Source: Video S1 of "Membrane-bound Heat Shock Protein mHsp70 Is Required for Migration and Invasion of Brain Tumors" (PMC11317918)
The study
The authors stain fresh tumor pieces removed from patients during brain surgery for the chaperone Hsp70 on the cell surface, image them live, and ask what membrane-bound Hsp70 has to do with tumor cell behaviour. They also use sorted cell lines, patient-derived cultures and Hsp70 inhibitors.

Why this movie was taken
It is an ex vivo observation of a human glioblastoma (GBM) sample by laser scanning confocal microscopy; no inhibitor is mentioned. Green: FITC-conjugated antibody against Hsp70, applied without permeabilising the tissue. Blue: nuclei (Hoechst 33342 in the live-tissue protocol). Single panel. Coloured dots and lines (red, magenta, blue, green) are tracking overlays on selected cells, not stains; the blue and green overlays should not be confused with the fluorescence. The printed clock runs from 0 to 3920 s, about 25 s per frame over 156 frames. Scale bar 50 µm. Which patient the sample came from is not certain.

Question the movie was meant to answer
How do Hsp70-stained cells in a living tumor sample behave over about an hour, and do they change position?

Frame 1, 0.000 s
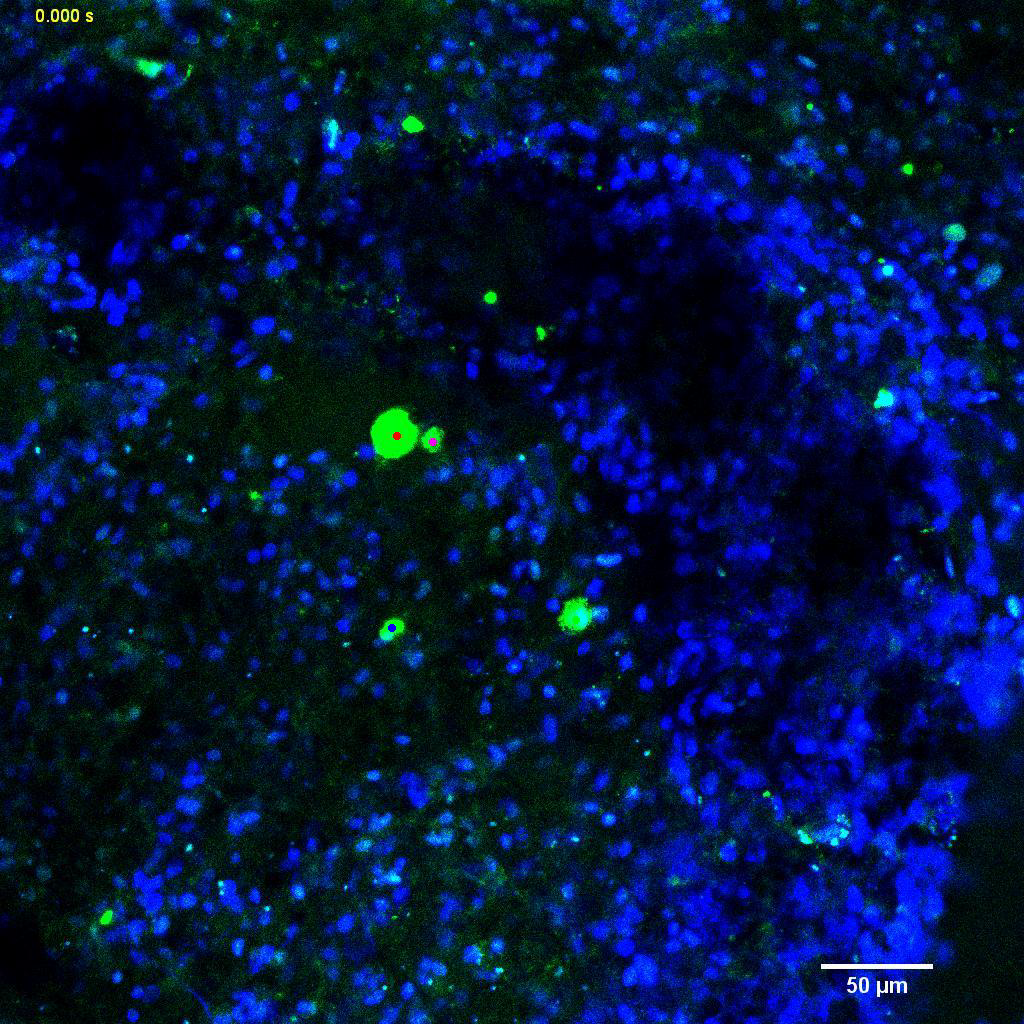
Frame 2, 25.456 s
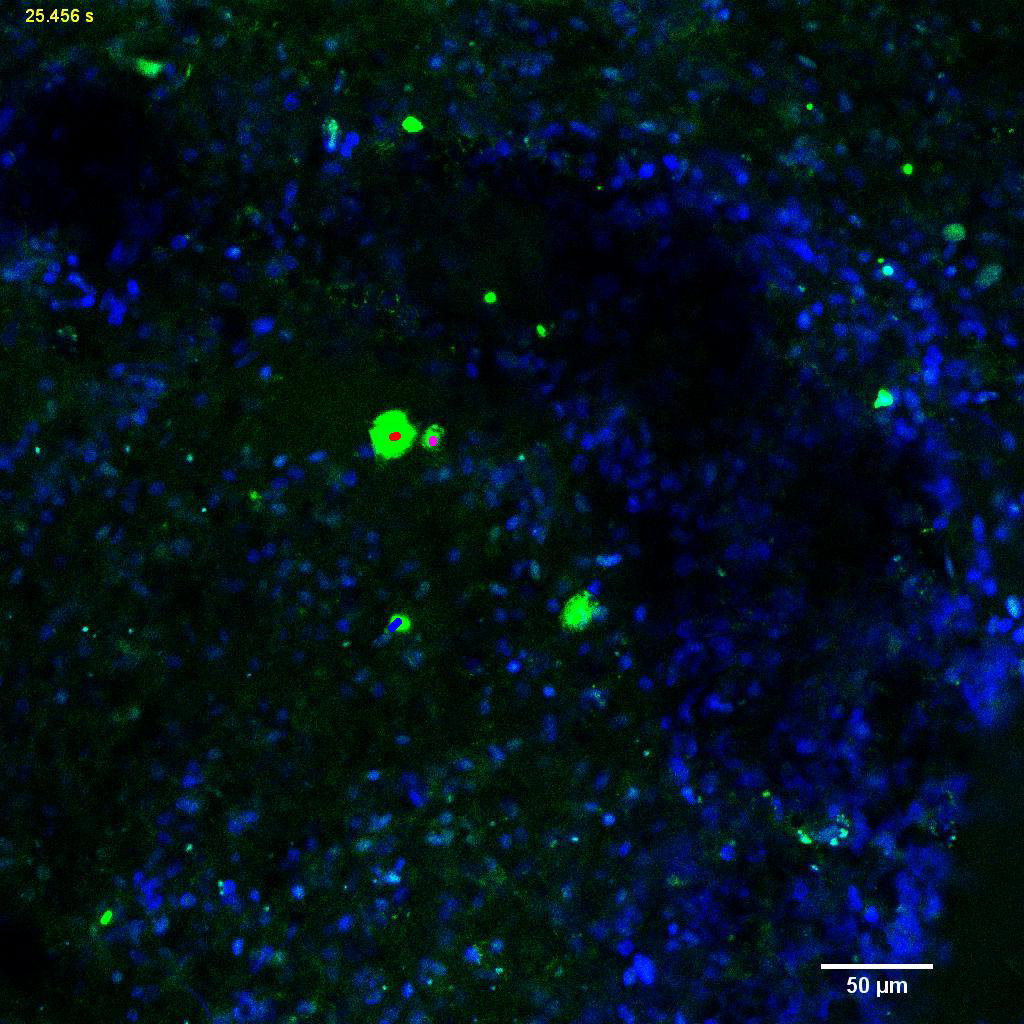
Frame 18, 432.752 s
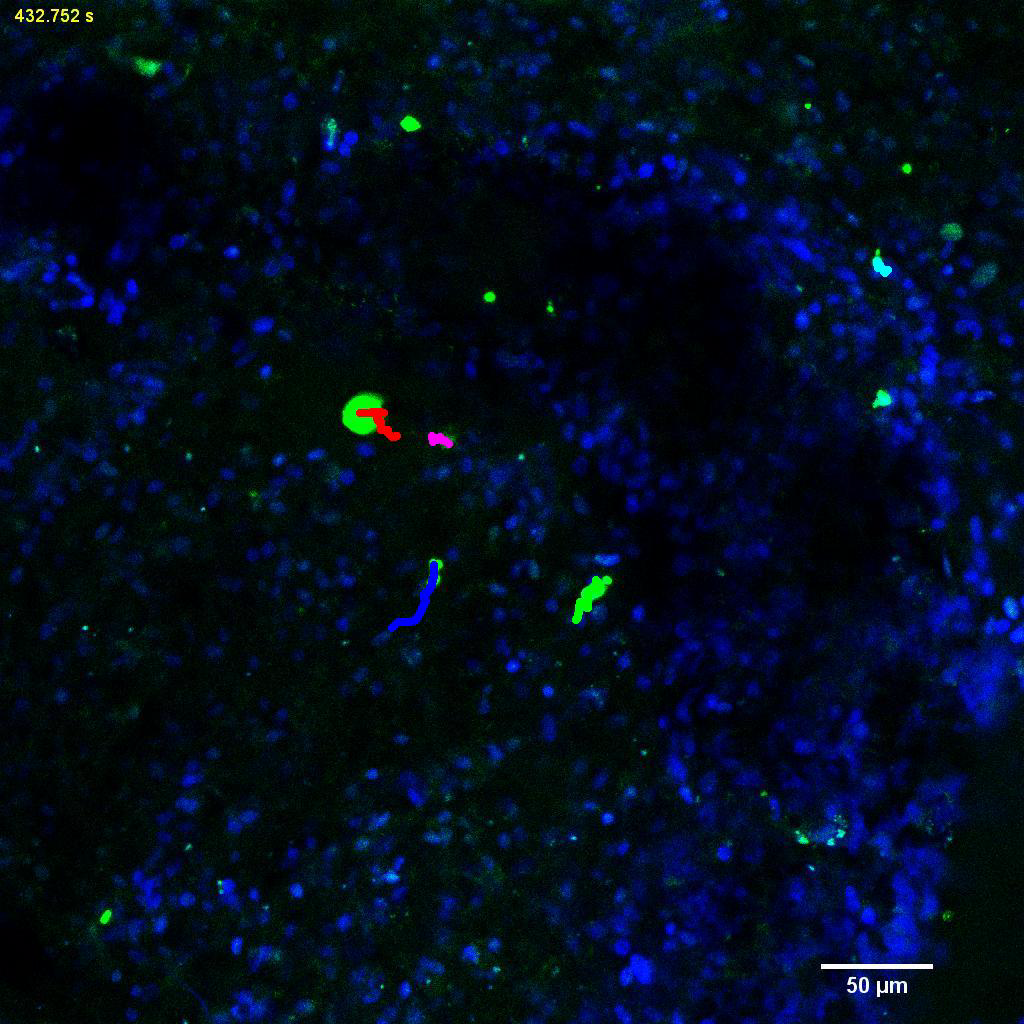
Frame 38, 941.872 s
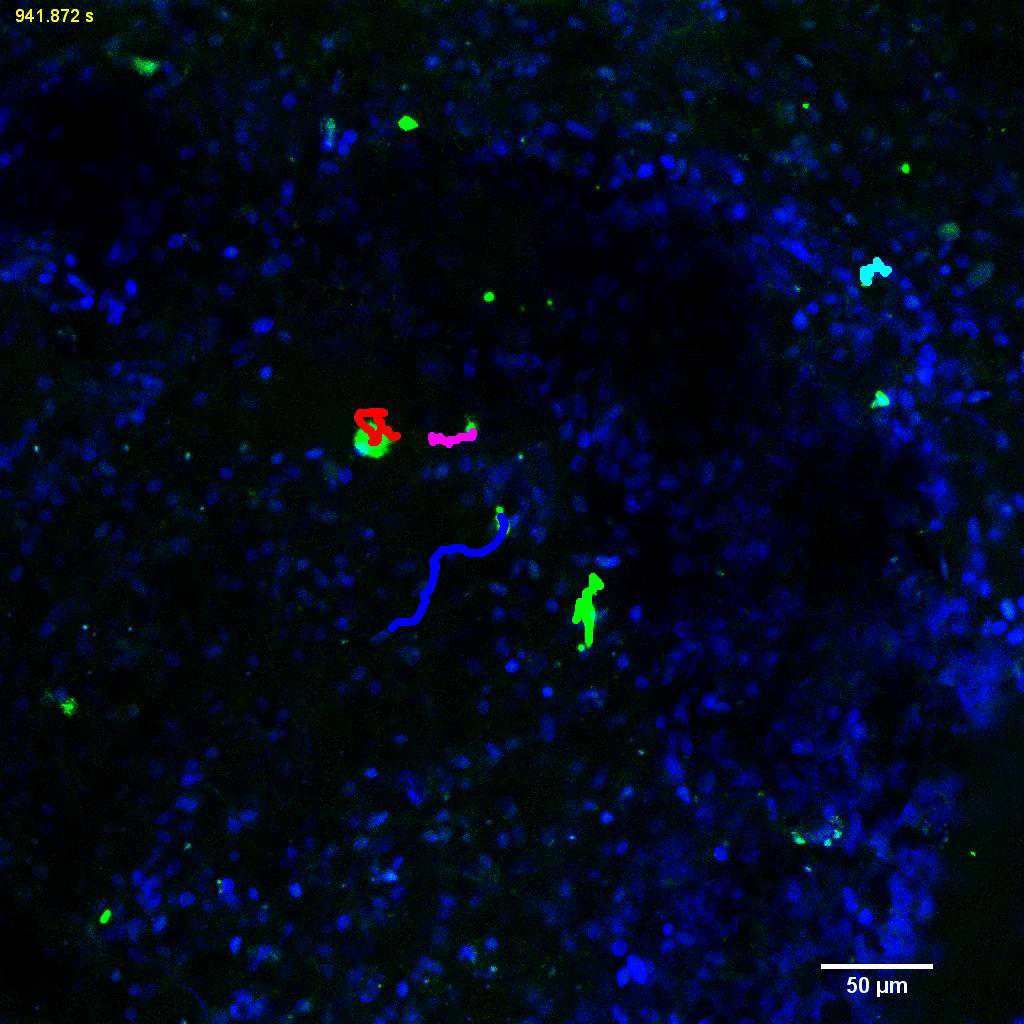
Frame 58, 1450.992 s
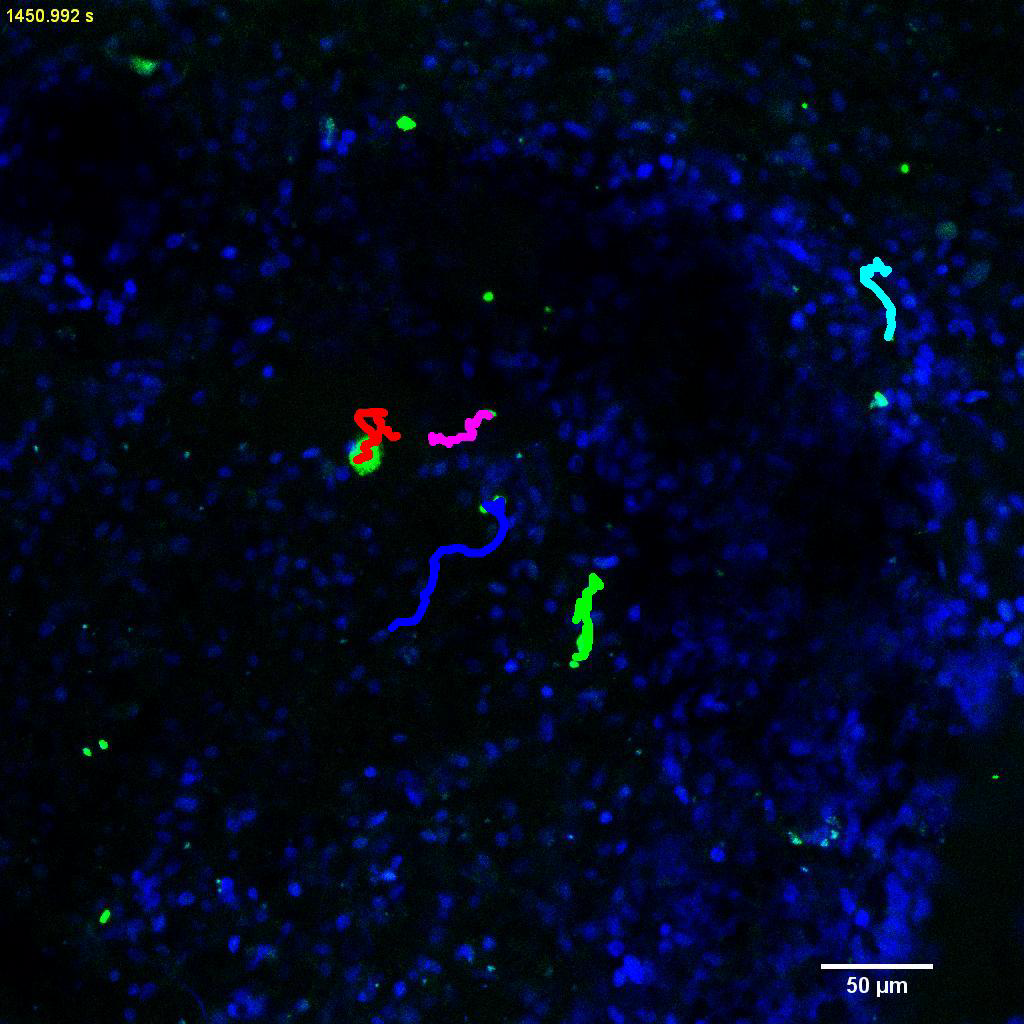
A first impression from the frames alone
Hsp70-stained movers travel at leukocyte-like speed with stop-and-go, reversing paths. Frames: stained cells run at about 5 µm/min, with bursts of 8-10 µm/min, while neighbouring nuclei stay fixed. They pause, turn sharply and reverse polarity. Established: the notes cite patient-derived glioblastoma cultures at about 19-42 µm per hour and T cells in mouse tumors at a few µm/min. Inference: the most motile Hsp70-stained cells may be microglia, macrophages or other leukocytes. They could carry their own surface Hsp70, have picked up tumor-derived Hsp70, or bind the antibody through Fc receptors. If so, a link between surface Hsp70 and motility in whole tissue could partly reflect cell type. A fast amoeboid tumor subpopulation is the more novel alternative.

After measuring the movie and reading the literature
Hsp70-stained cells crawl quickly through tumor tissue
In one fresh human brain tumor piece, five hand-tracked Hsp70-stained cells crawl at about 2-4 micrometres per minute past almost motionless neighbours; whether they are immune cells or tumor cells was not tested.

No test available here can say what kind of cell is moving: 0 of 5 tracked cells carries a lineage label, and the figure of this experiment, Supplementary Fig. S6, could not be opened. What follows is about behaviour.

All five tracked Hsp70-stained cells do crawl through this one piece of glioblastoma. The tissue shifts about 3 µm in 65 min, and over 650 neighbouring nuclei move a median of 0.45 µm in 8.5 min. In the overlay-free crop, 4 of 381 unstained nucleus-windows shifted more than 3 µm; two lie beside stained cells, one near the printed clock and one is unexplained, so a rare unstained mover is not excluded. The same test gave 13 of 73 for stained windows.

The first reader's speed fits 1 of 5 cells. The small cell averages about 4-4.5 µm/min; the other four average 1.7-2.7, with brief peaks of 4-10. Pauses fill 15-31% of intervals, although only one of six static control spots stayed cleanly locked. Turning is mostly gentle (median 16-43°), which does not fit reversing paths in general; clear returns occur in two of five cells. Several stained objects never move.

The comparison behind the leukocyte argument was uneven. The paper's 40 µm/h for Hsp70-positive explant cells comes from 15-min frames. At that spacing these cells give 57-129 µm/h. The gap falls from 7-16-fold to 1.4-3-fold, and the slower three overlap the paper's own range. Burst-and-pause movement is also known in labelled human glioblastoma cells, though there the high-speed class starts at 20 µm/h (PMC6301947).

For an immune identity speak small bodies, lobes that split and rejoin in two of three cropped cells plus one untracked cell, and bursts of 8-12 µm/min. Against it speak the modest averages, persistent paths, a 19-µm-wide starting cell, and saturated green that makes shape unreliable. I put immune identity for the fastest one or two cells at about 50%, fast tumor cells at 35%, and claim nothing for the rest.

The paper reports these motile cells and reads them as tumor cells; its text, as read, mentions no immune marker or Fc block. Its sorted-line result, faster Hsp70-high U251 and C6 cells, cannot be explained by leukocytes, though the U251 difference is small. What may be left as new is only the untested cell-type confound. Live staining with Fc block, isotype-FITC, immune and tumor markers would settle it.

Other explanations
(a) Fast Hsp70-positive tumor cells, the authors' reading: about 35%. For: same paper's explant cells reach about 80 µm/h (mHsp70+, IBD, 15-min frames) and about 100 µm/h (GAA, about hourly frames), overlapping the slower movers here (57-96 µm/h); Fig. 1 co-stains link Hsp70 to GD2/pPIX in oncostream cells. Against: the two fastest run at 122-129 µm/h at 15-min spacing and burst to 8-12 µm/min, while Parker et al. call bursts above 20 µm/h high-speed at 11-min sampling. Not run: tumor marker on these cells. 
(b) Frame-interval effect: shown to explain part of the gap. The naive 5 µm/min versus 19-42 µm/h is 7-16-fold; at 15 min it is 1.4-3-fold against 40 µm/h. It does not explain the whole gap; tissue versus culture is uncontrolled. 
(c) Drift, flow or floating cells: against, because neighbouring nuclei stay put and paths differ. 
(d) Stained debris inside an unstained phagocyte: about 10%, for the small cell, which often shows separate green bodies without a clear nucleus of its own; this is also an immune reading. 
(e) Selection by the authors: the five cells were tracked because they move; several stained objects stay still, so staining alone does not predict movement.

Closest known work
Opened: PMC11317918, the source: same cells reported as motile and read as tumor cells. Opened (passages): PMC6301947, the nearest independent paper: human GBM slices, labelled tumor cells tracked every 11 min, with bursts, pauses and a fast minority past stationary neighbours; high-speed bursts defined above 20 µm/h. It lacks Hsp70 and 25-s sampling. Opened (passages): PMC9324761, neutrophils increase glioma cell motility; tumor cells count as migratory above 4 µm/h; no leukocyte speeds in the passages read. Seen only in listings: PMC5730558, PMC7982483. Left as new, at most: five Hsp70-stained cells at 25-s sampling in live human GBM, with peaks of 4-12 µm/min, and the untested cell-type confound; even the speeds may be in the unseen Fig. S6. Seven searches, so absence is weak evidence.

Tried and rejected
Drift and flow. Frozen frames in S2: none. First overlay tracks gave impossible peaks >100 µm/min where lines cross themselves; replaced by jump-limited tracks and S2 centroids. S2 'magenta' centroid track jumped to the big cell, discarded. Four of six static-spot controls failed and one more slipped, so pause fractions carry tracking uncertainty. Green fading (20.8 to 3.9) affects sizes and detectability. S1 and S2 clocks differ by about 4%. My earlier wording that the unstained hits in a check were mostly at stained cells was too strong: one of four is unexplained. Fig. S6 image could not be opened.

